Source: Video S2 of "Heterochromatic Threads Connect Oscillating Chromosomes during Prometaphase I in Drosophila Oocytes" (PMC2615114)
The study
The authors use live and fixed imaging of Drosophila melanogaster oocytes to ask how homologous chromosomes that have not recombined (achiasmate) behave on the meiosis I spindle before they segregate.

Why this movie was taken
It is one of a set of live oocytes filmed around germinal vesicle breakdown and spindle assembly. The oocyte is FM7/X: the balancer FM7 suppresses X recombination, so the two X chromosomes are achiasmate, as the small 4th chromosomes always are; the major autosomes are normally joined by chiasmata. Approximately stage 13 oocytes were dissected into halocarbon oil and injected with OliGreen (DNA, green) and rhodamine-conjugated tubulin (spindle microtubules, red), then filmed by confocal at 23-24°C. Single panel; each frame should be a maximum projection of 10 planes 1 µm apart, about 40 s between frames. The printed clock runs from 0.00 to 85.51 min. No scale is given.

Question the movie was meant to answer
How are the chromosomes arranged relative to one another and to the spindle over time in an oocyte with achiasmate X chromosomes, and does their arrangement change?

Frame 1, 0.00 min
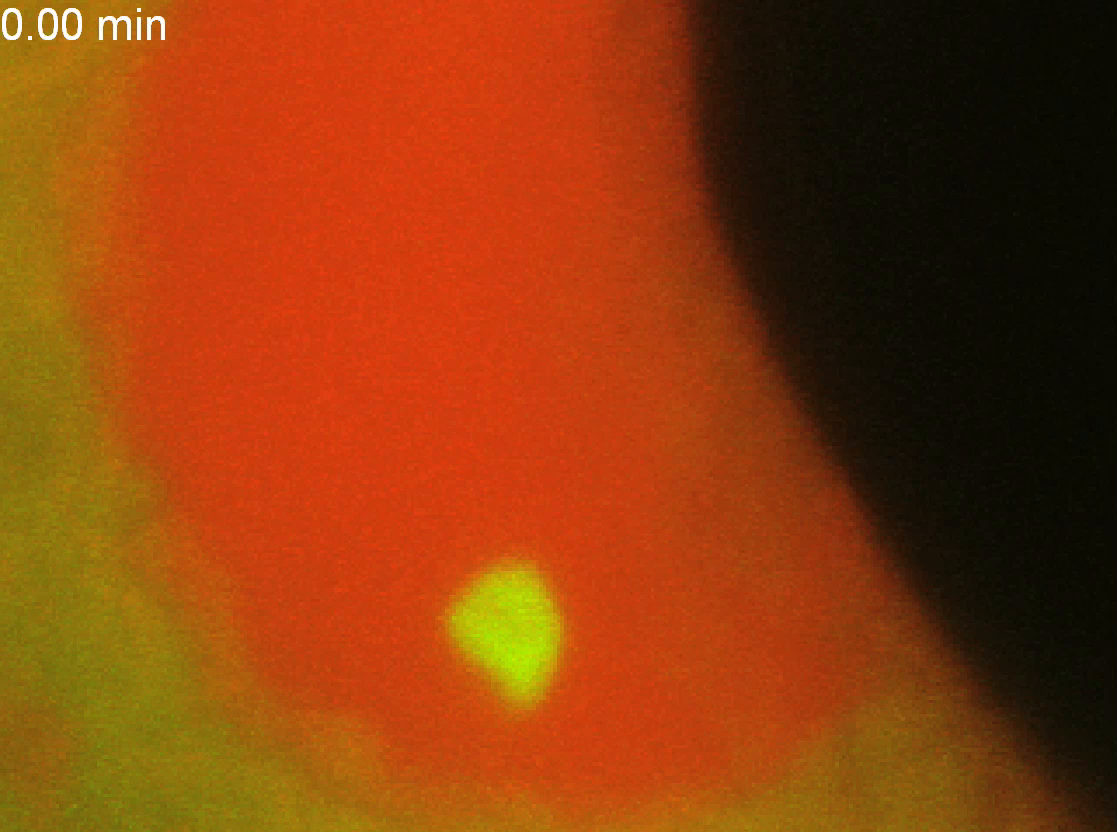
The oocyte is at the threshold of meiosis I spindle assembly, with its chromosomes still packed into a single karyosome and no organised microtubules around them. Rhodamine-tubulin fills a large rounded territory beneath the oocyte edge, which is probably the germinal vesicle. In other work intact nuclei largely exclude tubulin, so this diffuse filling suggests that the envelope has recently become permeable, although its breakdown is not seen here. The ragged border with the surrounding, probably yolky, cytoplasm shows that the two compartments have not yet mixed fully.

OliGreen marks the karyosome as one compact, blunt wedge lying off-centre in this territory. No chromosome stands apart, so the X chromosomes and the 4ths cannot be told from the autosomes.

Drosophila oocytes lack centrosomes. Microtubules gather around the chromatin, and motors and crosslinking proteins then shape them into a bipolar spindle. Chiasmata hold recombined homologs together against poleward pull; the achiasmate FM7/X pair and the 4ths lack that link and are known to depend on heterochromatic pairing to segregate. The movie tests whether these chromosomes stay with the main mass or move separately along the spindle, and whether any such arrangement lasts.

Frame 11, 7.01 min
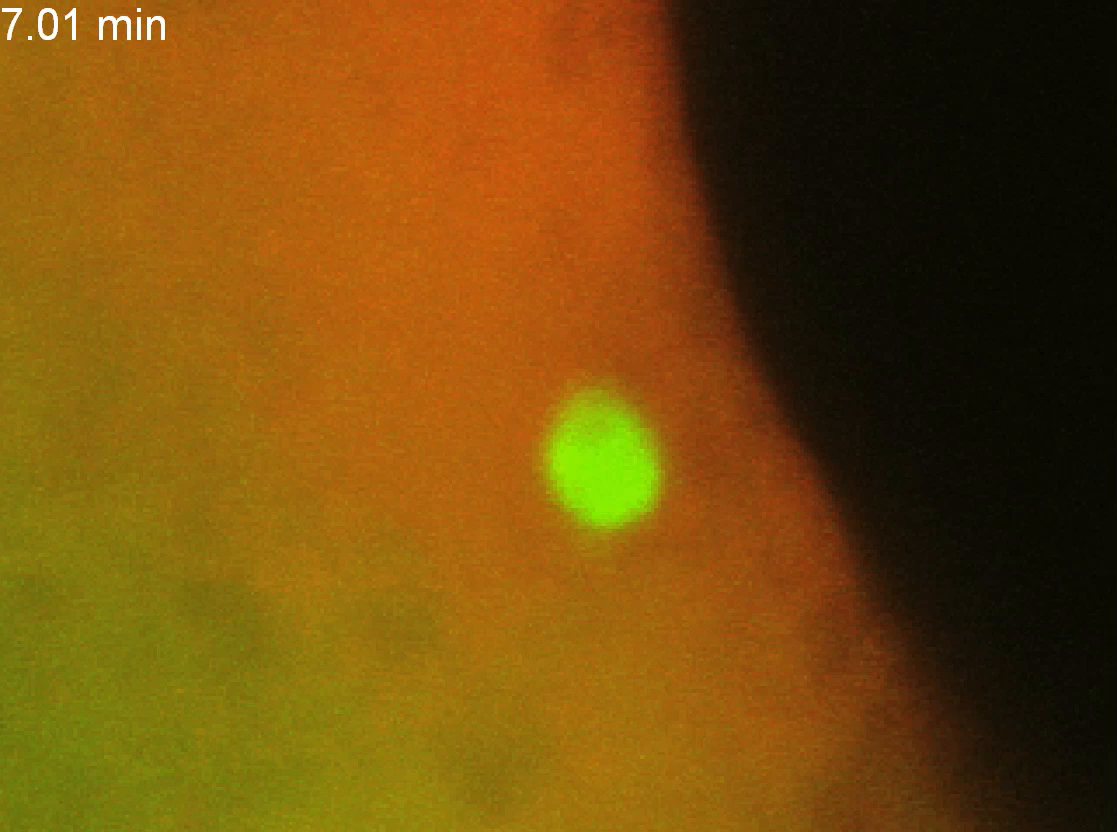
The oocyte is completing germinal vesicle breakdown as the former nuclear contents mix with the cytoplasm. Rhodamine-tubulin keeps a distinct border until about 2 min, then the border softens and is largely lost by about 5 min. By 7 min only a shallow gradient remains, strongest near the oocyte edge. This supports the earlier reading that the envelope was already permeable. Envelope remnants or slow exchange with yolky cytoplasm probably kept the compartments apart until then.

The karyosome has rounded from a wedge into a smooth oval and now lies about half as far from the oocyte edge. It nears the edge throughout the interval, fastest between about 3 and 5 min as the border disappears, so cytoplasmic flow or release from the nuclear periphery may have carried it.

OliGreen still shows one mass with no separate X or 4th chromosomes. Rhodamine-tubulin forms no visible fibres around it, so this repositioning and rounding precede any detectable spindle.

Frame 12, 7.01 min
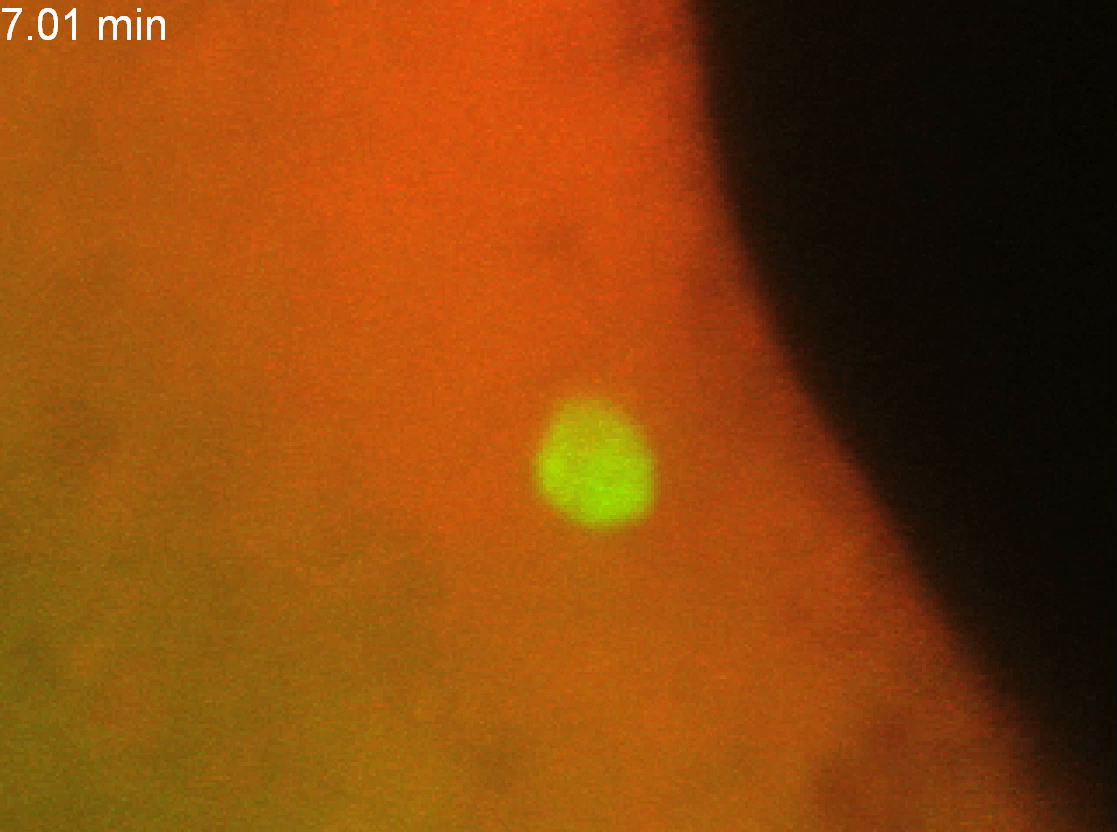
The oocyte shows no clear biological progress here. The chromosomes remain in one karyosome and rhodamine-tubulin still forms no fibres around it. Both frames carry the same clock time, yet OliGreen drops while tubulin brightens across the whole cytoplasm and the oocyte edge shifts. That pattern fits a restart with new detection settings and focus better than DNA loss or tubulin recruitment, so the slightly wider gap between karyosome and edge should not be read as migration.

With OliGreen no longer saturated, the karyosome appears slightly angular and unevenly stained, with denser patches inside. The smooth oval noted earlier was therefore partly a product of saturation. The patches are probably regions of differing chromatin packing or individual bivalents pressed together, but they cannot be assigned to the X chromosomes, the 4ths or the autosomes. No achiasmate chromosome has visibly left the mass, and no spindle axis yet exists along which one could move.

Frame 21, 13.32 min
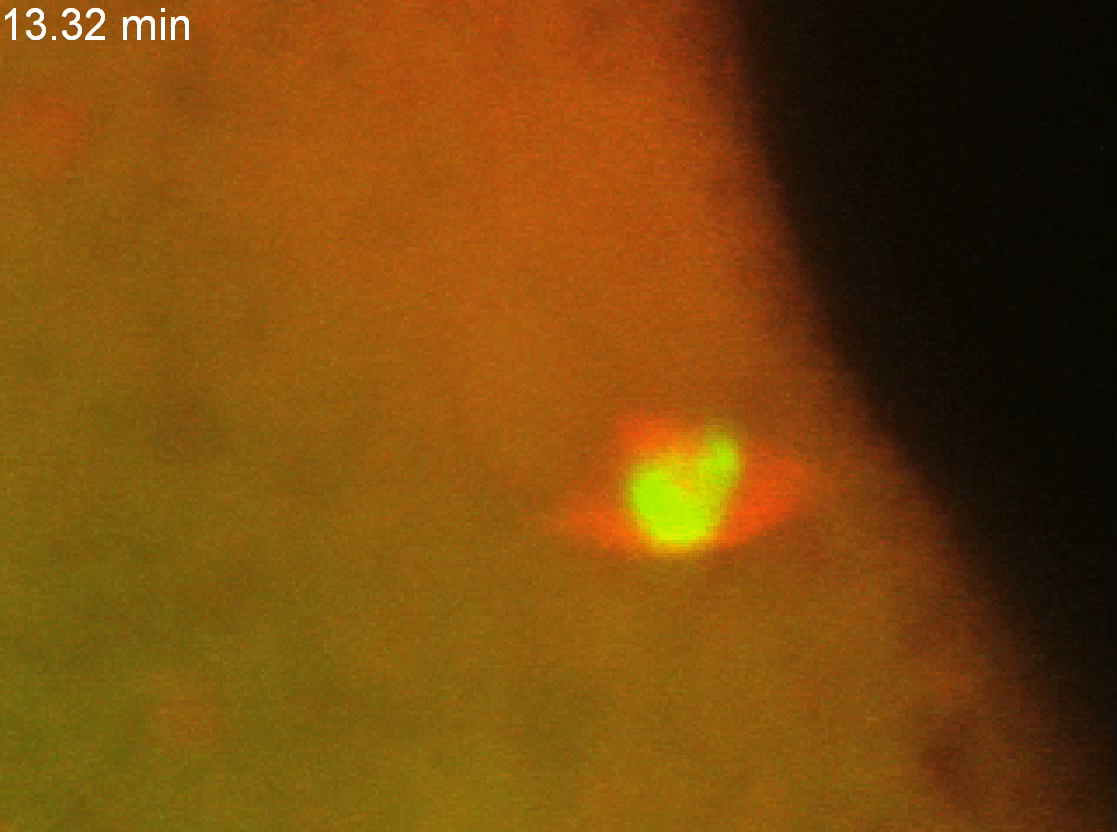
The oocyte has begun building its meiosis I spindle, and the chromosomes are starting to loosen from the karyosome. Rhodamine-tubulin first forms a streak over the chromatin at about 7.7 min, then flanks it by 9 min. This supports assembly from the chromatin outward, without centrosomes. One tapering bundle extends toward the oocyte edge by 10.5 min, and an opposite one is clear by about 12 min. A third lobe beside the chromatin at 13.3 min shows that the poles are not yet fully focused; motors and crosslinkers are probably still sorting the bundles.

The karyosome becomes angular as fibres surround it, then notched from about 11 min. By 13.3 min, OliGreen shows a smaller lobe projecting obliquely to the emerging spindle axis, still joined to the main mass. Microtubule forces are probably prising chromosomes apart. The lobe could contain the achiasmate X chromosomes or an autosomal bivalent; neither it nor the 4ths can be identified, and nothing has separated toward a pole.

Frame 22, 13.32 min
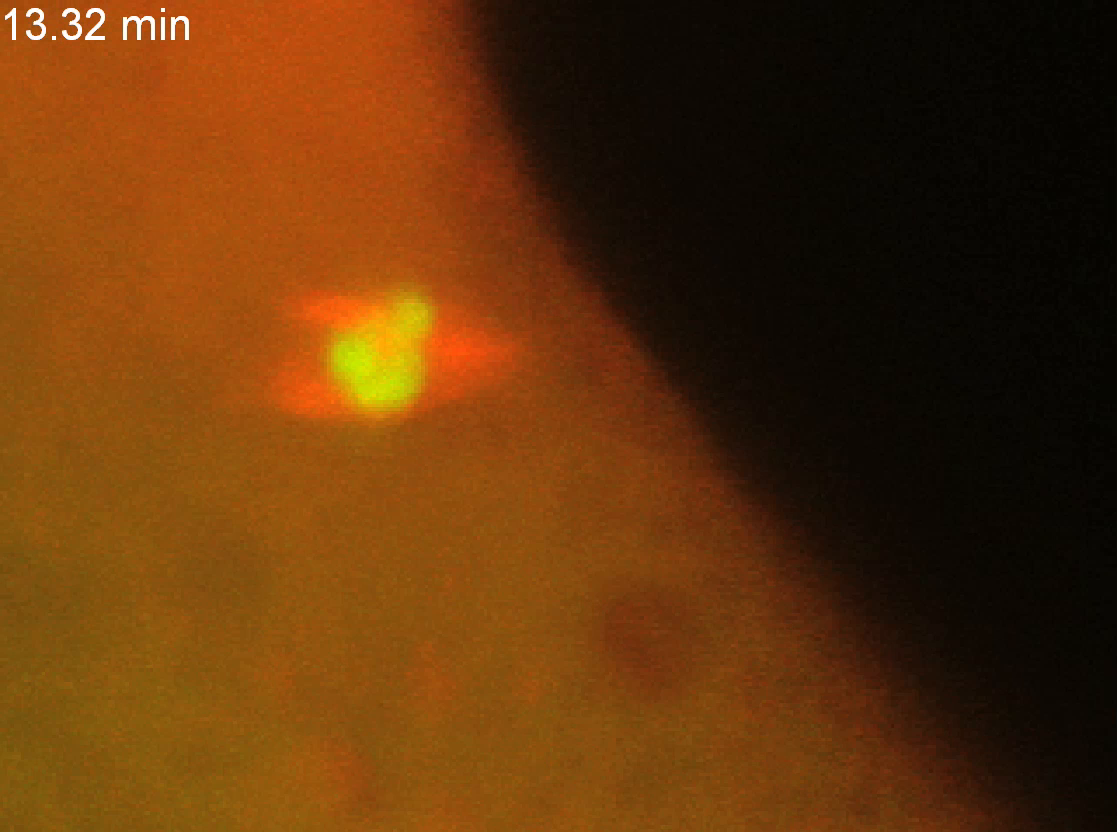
The spindle is still partway through assembly, and little has clearly progressed. The clock repeats at 13.32 min while the chromosomes, spindle and oocyte edge all shift together, so this is a recentred restart and not spindle migration; how much time really passed is uncertain.

Rhodamine-tubulin shows one tapering bundle toward the oocyte edge and two separate bundles toward the interior. The third lobe noted earlier is therefore better read as part of a split interior pole, and it may have lengthened slightly. Without centrosomes, motors and crosslinkers must draw such bundles together, and here they have probably not yet done so on the inner side.

With OliGreen less saturated, the main mass resolves into at least two joined lobes around a dimmer centre, with the smaller oblique lobe still attached. These are probably bivalents or groups of them loosening from the karyosome, but none can be identified as X or 4th, and none has moved out along the spindle.

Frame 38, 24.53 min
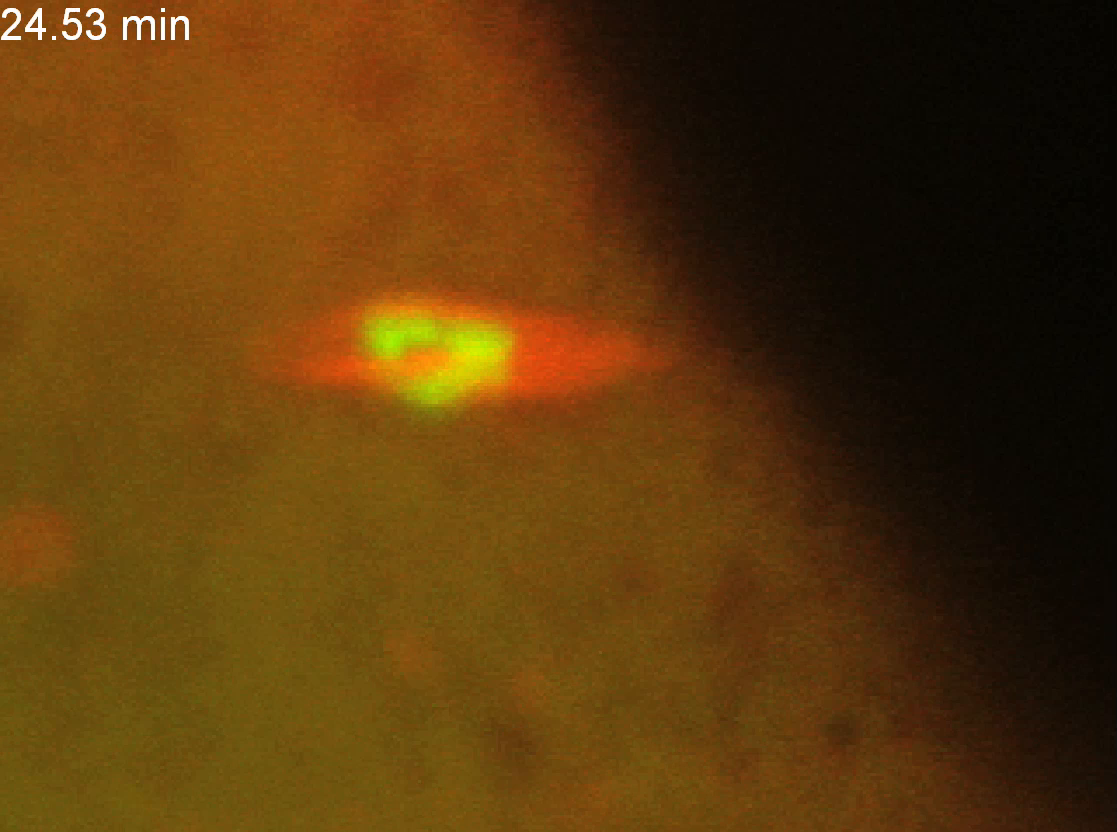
The oocyte has turned its loose microtubule bundles into an elongated bipolar spindle, and the chromosomes have begun to spread along its axis. Rhodamine-tubulin first strengthens and lengthens the bundle facing the oocyte edge, while the interior side stays split or blunt until about 22 min. The interior bundles then draw together and form a taper by 24.5 min, as expected if motors and crosslinkers focus acentrosomal poles. The spindle is now about one and a half times longer, and its outer tip lies near the cortex without the chromosomes having clearly moved closer.

OliGreen shows the oblique lobe folding back into a compact block by about 19 min. From about 20 to 21 min the block shears and opens, with one part displaced toward each pole and tubulin signal in the gap by 22.4 min. The chromosomes thus begin to open before the interior pole is focused. Opposing poleward forces are probably stretching bivalents or pulling less constrained homologs apart. All visible chromatin remains joined, so this is not anaphase, and the X chromosomes and 4ths still cannot be identified.

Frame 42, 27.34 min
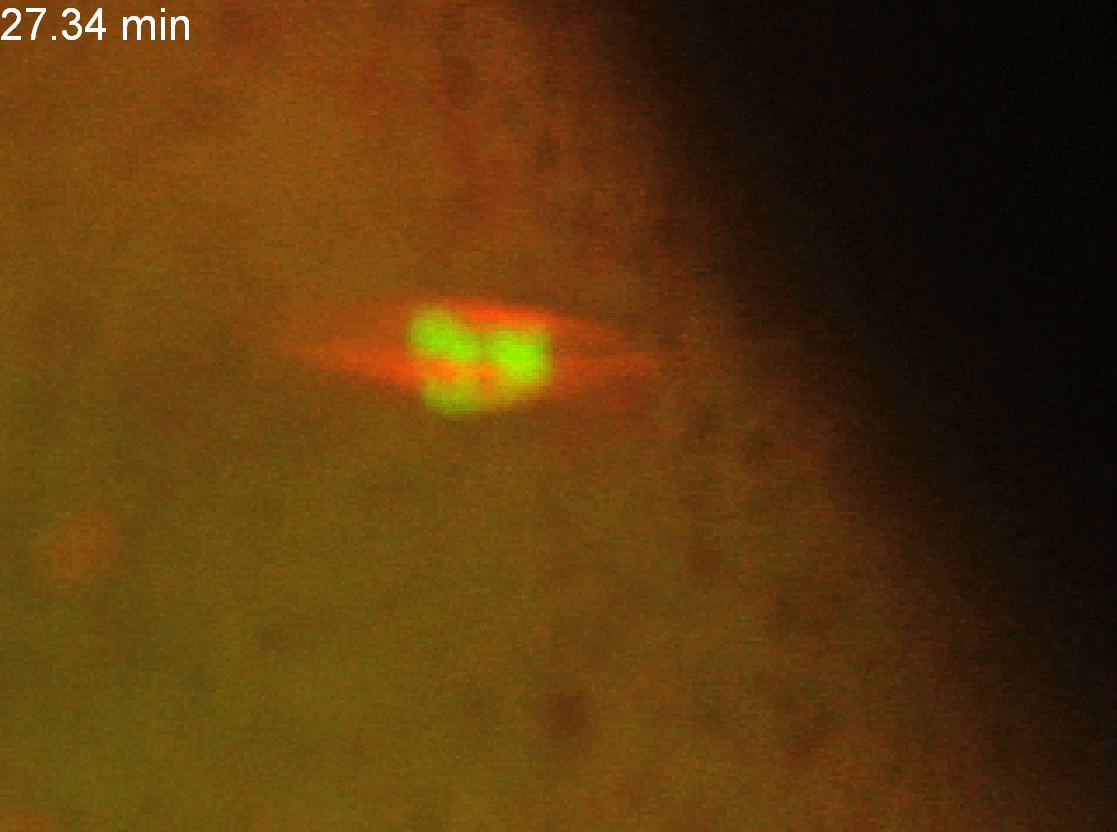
The spindle is remodelling around the chromosomes without pulling them further apart. Its half facing the oocyte edge shortens gradually, by roughly a quarter, while the interior half keeps about the same length, so the chromosomes end up nearer the spindle's middle. Rhodamine-tubulin in the outer half also goes from a filled cone to thinner strands with a dim gap between them. Probably microtubules there are being lost or gathered into fewer bundles, which would balance the two half-spindles, though a tilt of the outer tip out of the imaged planes could contribute.

OliGreen now resolves two bright lobes joined at a narrow waist, plus a dimmer lobe at the spindle's side. A tubulin band widens between the interior-facing bright lobe and the side lobe, suggesting that microtubules run between chromosome groups. The mass has not lengthened along the axis, so the earlier poleward opening has paused. The lobes could be autosomal bivalents or include the X chromosomes; no separate X or 4th is visible.

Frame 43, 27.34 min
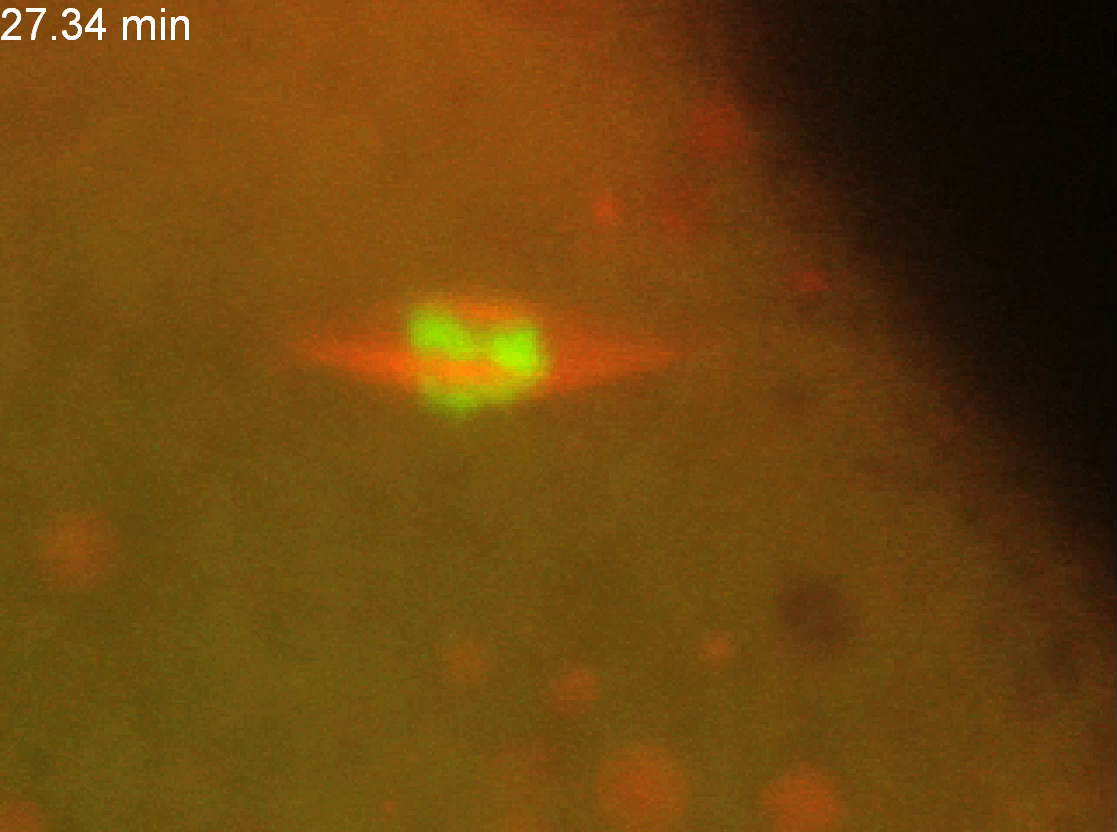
The oocyte holds its chromosome arrangement here, and no clear biological progress can be read. The clock repeats at 27.34 min, while new round inclusions come into view and the oocyte edge shifts away from a nearly stationary spindle. This is most likely another refocused restart, so the wider gap to the edge is not spindle migration.

In this focus, rhodamine-tubulin fills the outer half-spindle as a single taper, so the thinner strands and dim gap noted earlier were probably at least partly focal, not microtubule loss. The outer tip reaches only slightly farther and the two halves stay nearly equal, which supports the balanced bipolar shape.

OliGreen shows the same two bright lobes and the side lobe, joined in a C that opens toward the interior pole, with a tubulin band entering the opening. That the band persists at a changed focus suggests microtubules really do run between chromosome groups. No X or 4th has visibly separated.

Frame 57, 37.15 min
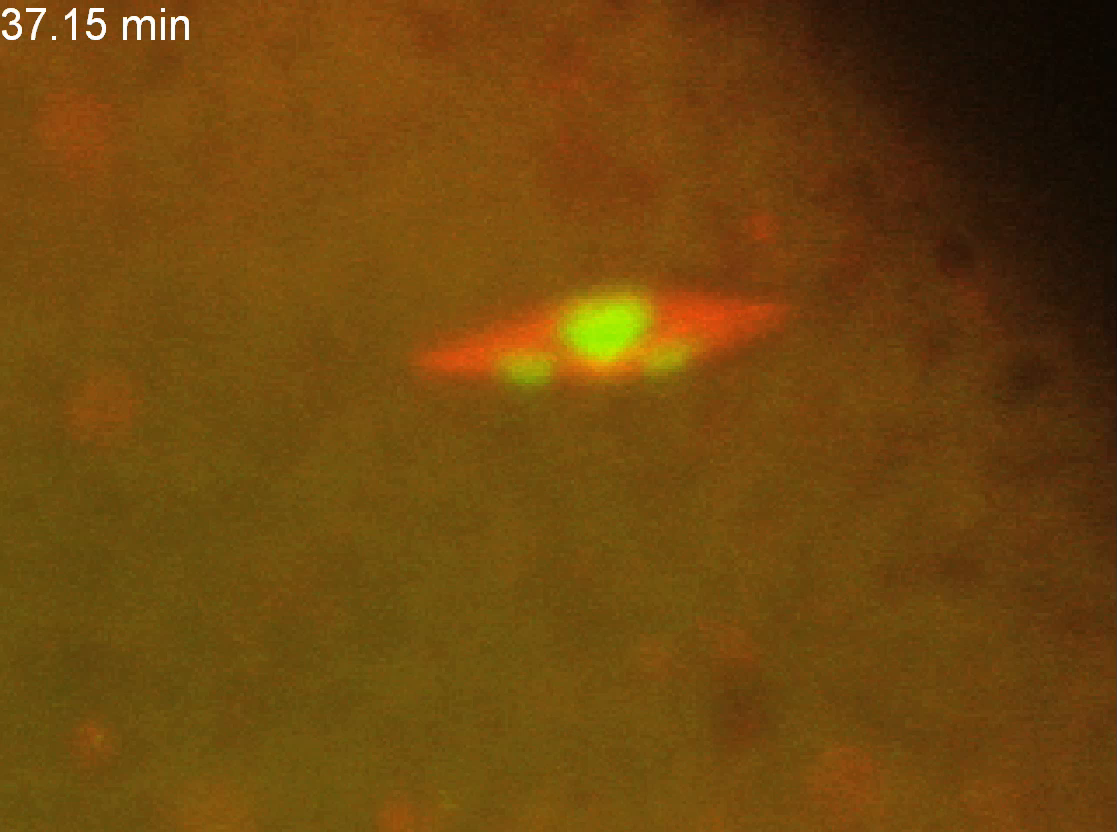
The oocyte has separated one pair of chromatin masses toward opposite poles while its remaining chromosomes pull together. OliGreen shows the dim side lobe notched into two by about 31 min. Its halves move apart mostly between 32 and 36 min, then hold at just over a third of the spindle's length, flanking a single bright mass. The two bright lobes have already joined into a bar by about 31 min, and this bar shortens into a compact oval as the pair leaves.

The spindle does not lengthen, so the pair probably moved along microtubules and was not carried apart by spindle elongation. Each mass holds roughly a tenth of the chromatin signal, plausible for one X and far too much for a 4th. Their paired origin and opposite directions fit the achiasmate FM7 and X, and the authors' caption to the DNA-only version of this film calls the chromosomes that leave the midzone achiasmate Xs. The central mass is probably the autosomes, with chiasmata balancing poleward pull, so this is prometaphase separation rather than anaphase. The side lobe, not the bright lobes, is therefore the X candidate. Rhodamine-tubulin tapers sharply at both poles, and the shift toward the edge is mostly whole-field drift.

